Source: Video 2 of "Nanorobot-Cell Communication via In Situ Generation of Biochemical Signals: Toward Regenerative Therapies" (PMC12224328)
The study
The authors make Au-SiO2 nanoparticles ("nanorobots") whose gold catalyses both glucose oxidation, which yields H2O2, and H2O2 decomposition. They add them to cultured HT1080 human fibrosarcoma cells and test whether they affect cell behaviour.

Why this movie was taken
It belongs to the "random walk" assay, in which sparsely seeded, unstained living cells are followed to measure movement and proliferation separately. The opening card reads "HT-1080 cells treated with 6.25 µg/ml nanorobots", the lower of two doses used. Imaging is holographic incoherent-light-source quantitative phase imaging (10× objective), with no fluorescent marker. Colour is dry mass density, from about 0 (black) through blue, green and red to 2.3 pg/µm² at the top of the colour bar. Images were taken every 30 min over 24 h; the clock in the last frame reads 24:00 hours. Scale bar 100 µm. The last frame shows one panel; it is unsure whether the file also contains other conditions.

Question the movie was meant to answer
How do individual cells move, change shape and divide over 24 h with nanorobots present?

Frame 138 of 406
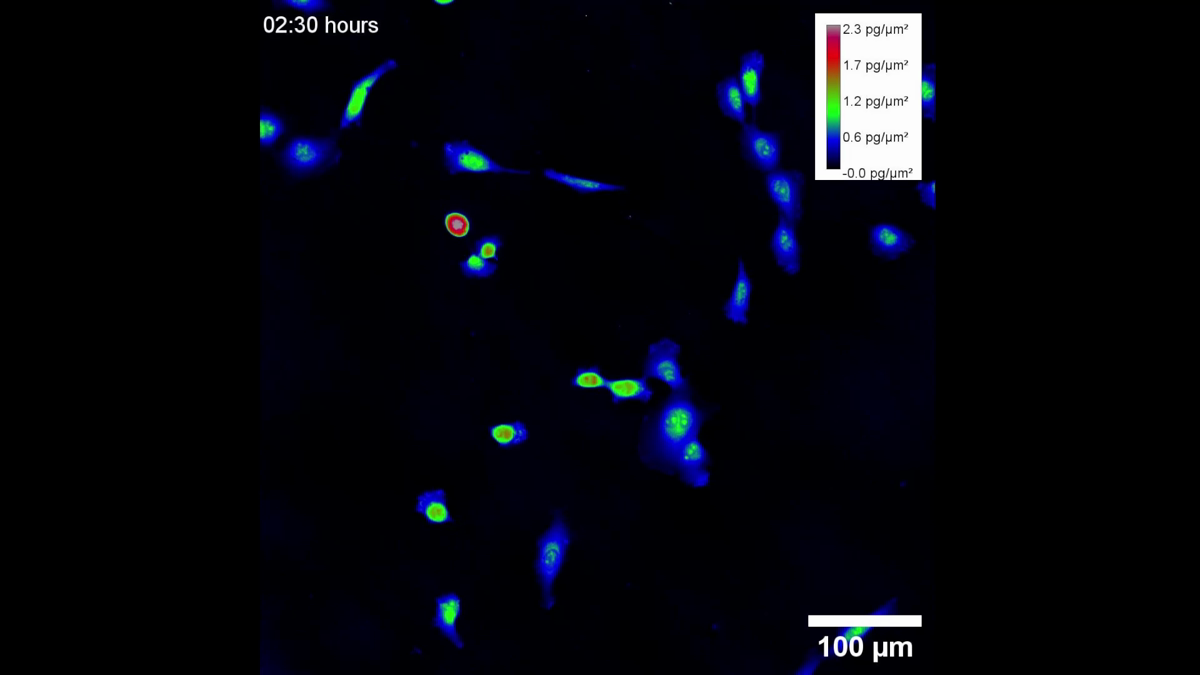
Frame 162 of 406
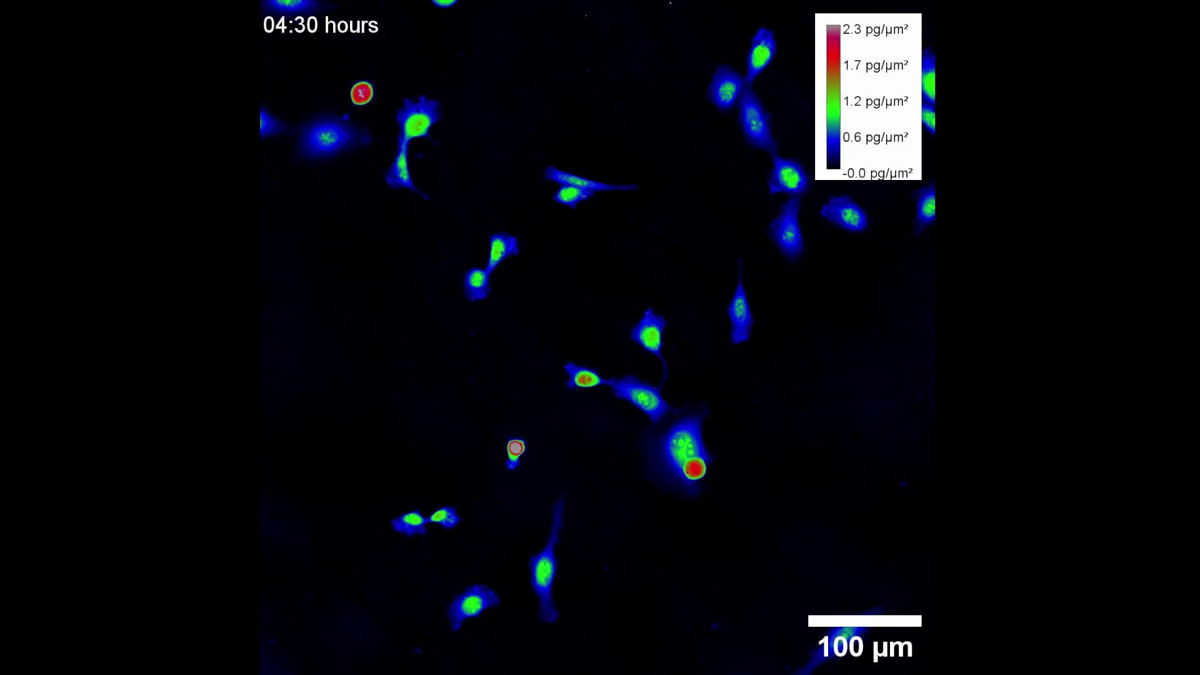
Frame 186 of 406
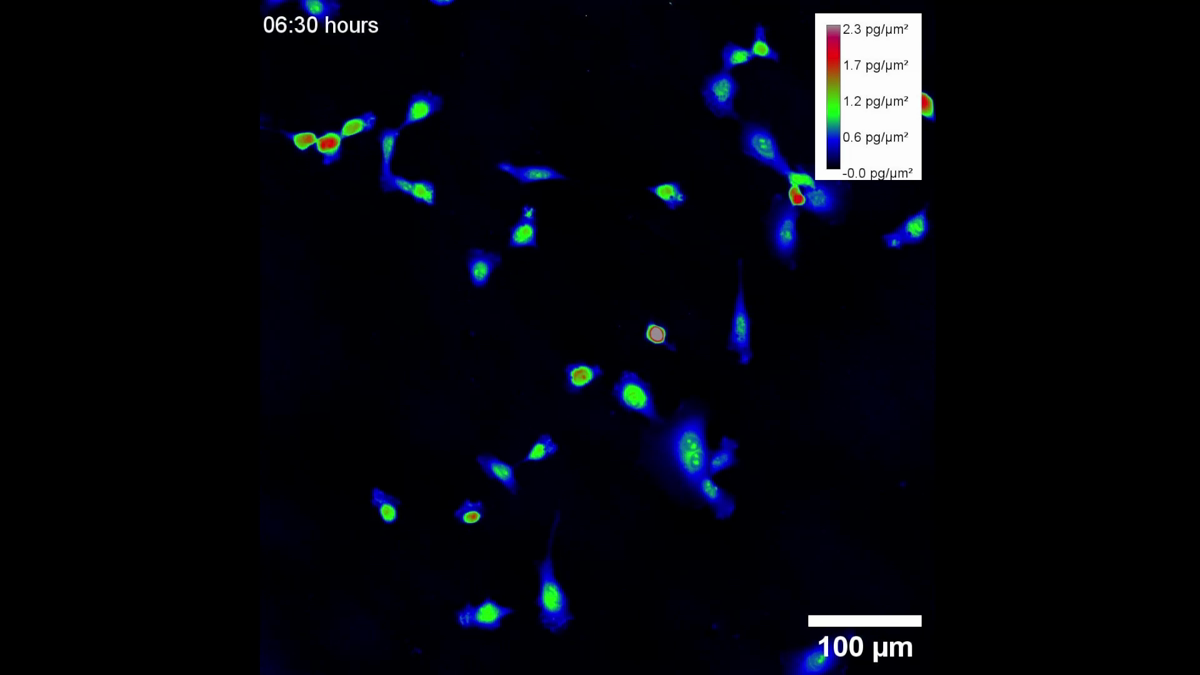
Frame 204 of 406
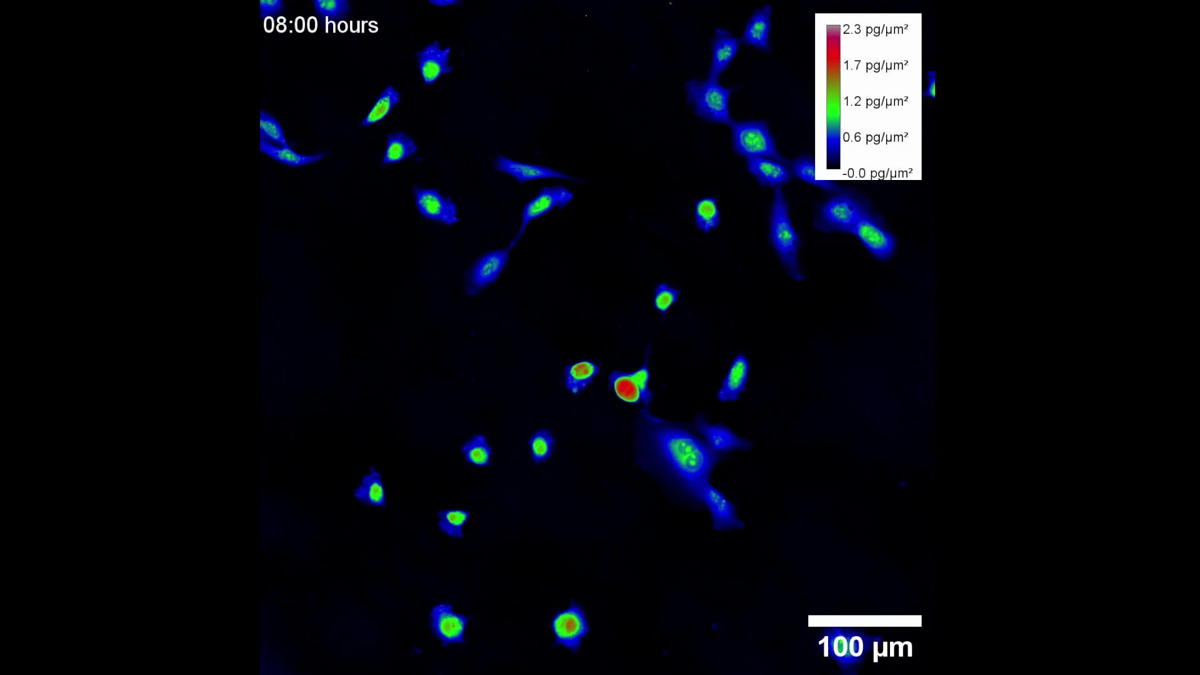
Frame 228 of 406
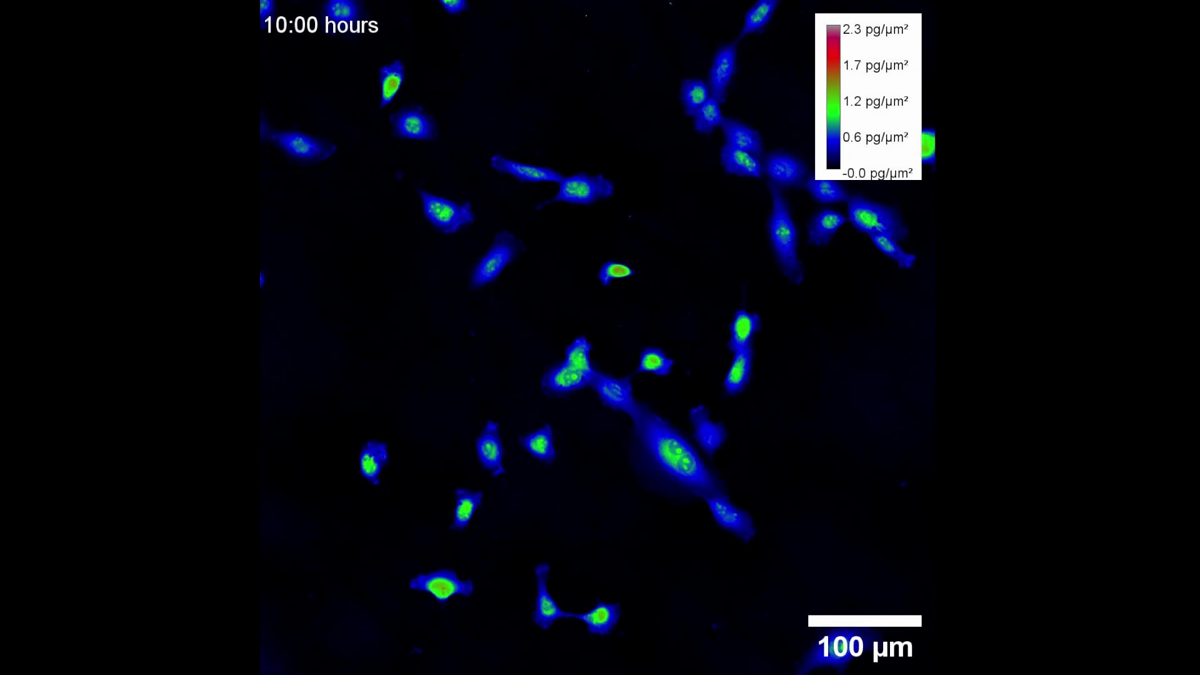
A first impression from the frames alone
Mitoses seem to recur locally about 11-12 h apart, implying a very short cycle in some lineages. Seen: several neighbourhoods have two rounds of mitosis at similar spacing. The cell attached to the large flat cell is a sphere at 4:30 and again at 16:00. Chain mitoses at 8:30 precede upper-right mitoses at 19:30-20:00. The bottom sphere at 9:00 precedes a bottom sphere near 21:00. Lower-left divisions at 3:00-5:00 precede ones at 15:00-17:00. Cell number (about two dozen to more than 70) and dry mass (about 7 to 22 ng) both roughly triple, equivalent to doubling in about 15 h if immigration is ignored. Inference: if the later mitoses are in descendants of the earlier ones, some cycles last about 12 h, which would be fast for a human fibrosarcoma line. Shared ancestry could also explain the local bursts. Lineages were not traced through crowding.

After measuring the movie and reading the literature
Many traced daughter cells divide after ~13 hours
Followed one by one through a single film, 12 of 15 newly born tumour cells divided again within 14.5 hours (6 of them within 12.5), which is the single-cell side of the 12.9-hour doubling time the paper already reports for this treatment.

Do the late mitoses in this HT1080 film come from the early ones, and how fast is the cycle? Two tests cannot be run: no control film is released, and there is no acquisition metadata. One part of the claim failed. The bottom sphere at 21:00 is an immigrant that entered from the lower border, and both daughters of the bottom sphere at 9:00 are still undivided at 24 h, more than 14.5 h after birth.

Elsewhere the reader was largely right. I reduced the file to its 49 distinct images, evenly spaced at the stated 30 min, and followed newborn cells image by image. The cell beside the large flat cell divides at 5.0 h; one daughter stays attached and divides at 16.5 h, an 11.5 h cycle, while its sister walks off and divides at 18.0 h. In the lower left, four of four daughters of two mothers divide after 12.5-14 h. In the upper-right chain the link is probable, but overlapping neighbours prevent a count.

Of 15 daughters followed, 6 divided within 12.5 h and 12 within 14.5 h; one took 17 h and two had not divided. The 13 completed cycles have a median of 13.0 h, rising to 13.5 h when the undivided cells are included and 14 h if all seven lost daughters were slow. So some cycles are near 12 h, but the centre is 13-14 h. Seven tracks are clean; six include a crossing.

Most daughters stay close: the median displacement is 43 um, and 10 of 13 divide nearest their own mother's site. But three do not, and two travelled over 200 um, so proximity alone is not proof of descent. Sisters were not significantly alike (p = 0.23, six pairs). Measurable single cells double their mass in a median of 12.8 h, so these are growth cycles.

The paper already holds the population form of this. Fig. 6B shows this field; Fig. 6D gives 12.9 h here and 16.8 h untreated. My own counts (14.0-14.7 h) and mass (14.9 h) for the field are a little slower. Supplementary Fig. S5 gives dry-mass doubling near 11.6 h in every condition, control included, which suggests, without proving, that fast growth belongs to the culture. An older study reports 20 h for HT1080. What is seen is a fast cycle in 15 cells of one field; why it is fast, and whether nanorobots matter, is untested.

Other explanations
1. Second-round cells are immigrants or unrelated. For: true of the bottom 21:00 sphere; 3 of 13 division sites lie nearest another mother. Against: continuous tracks for B, L1, L2 and E1_low. As main explanation 0.1.
2. Wrong time stamp or duplicated images. For: metadata unavailable. Against: 48 even steps match 30 min x 24 h and the Methods. 0.03.
3. Local synchrony inherited by sisters. For: sisters divide 0-3.5 h apart (mean 1.33 h). Against: not significantly closer than random pairing of the same 12 cycles (1.64 h, p = 0.23), with little power at 6 pairs. Undecided; can coexist.
4. Low-dose nanorobot H2O2 shortens the cycle. For: paper's 12.9 h versus 16.8 h untreated and 16 h with catalase. Against: dry-mass doubling ~11.6 h in every condition including control, and open-field counts include net entry. 0.3; untested here.
5. Selection: a 24 h window favours short cycles. For: two undivided daughters, one 17 h cycle, 7 lost. Bounds: median 13.5 h with censoring, 14 h in the worst case. Real but small; it does not remove the 6 cycles of 12.5 h or less.

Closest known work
Nearest: PMC12224328 (source, opened): same field, doubling 12.9 h. Left as new: only the traced times of 15 daughters and the local pattern.
PMC2033950 (opened): parental HT1080 double in 20 h over days in 24-well plates; same line, population counts, slower.
PMC6299096 (opened): lineage tracking in HCT116 colon cancer cells, intermitotic times ~16 h, sister correlation 0.73 in 80 pairs; same method, other line. My 6 sister pairs do not show such a correlation significantly.
PMC12199451 (opened, a check, no match for doubling), PMC10469173 (opened, a check, relative HT-1080 growth only), PMC3118187 (opened, a check, no match).
Search results only: PMC6303304, PMC8870653. No HT1080 single-cell intermitotic distribution was found in my searches.

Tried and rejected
First whole-field mass sum included legend and clock pixels and gave a false 17.6 h; redone with them masked. Automatic component masses merge touching cells; only unmerged readings were fitted. Sister synchrony beyond chance: not shown (p = 0.23). Bottom 9:00 -> 21:00 link: rejected. Possible 10 h cycle in the chain: not counted. My earlier statement that daughters stay within 100-150 um was measured and is wrong for two of 13 (212 and 230 um). Daughters of the 10.5-11 h sphere (born 11.5 h) could be followed at most 12.5 h: one appears undivided at 24 h after contact with neighbours, the other drifted left; not counted. One upper-right cell looks dense or rounded from 21 to 24 h; overlaps a neighbour, not pursued.

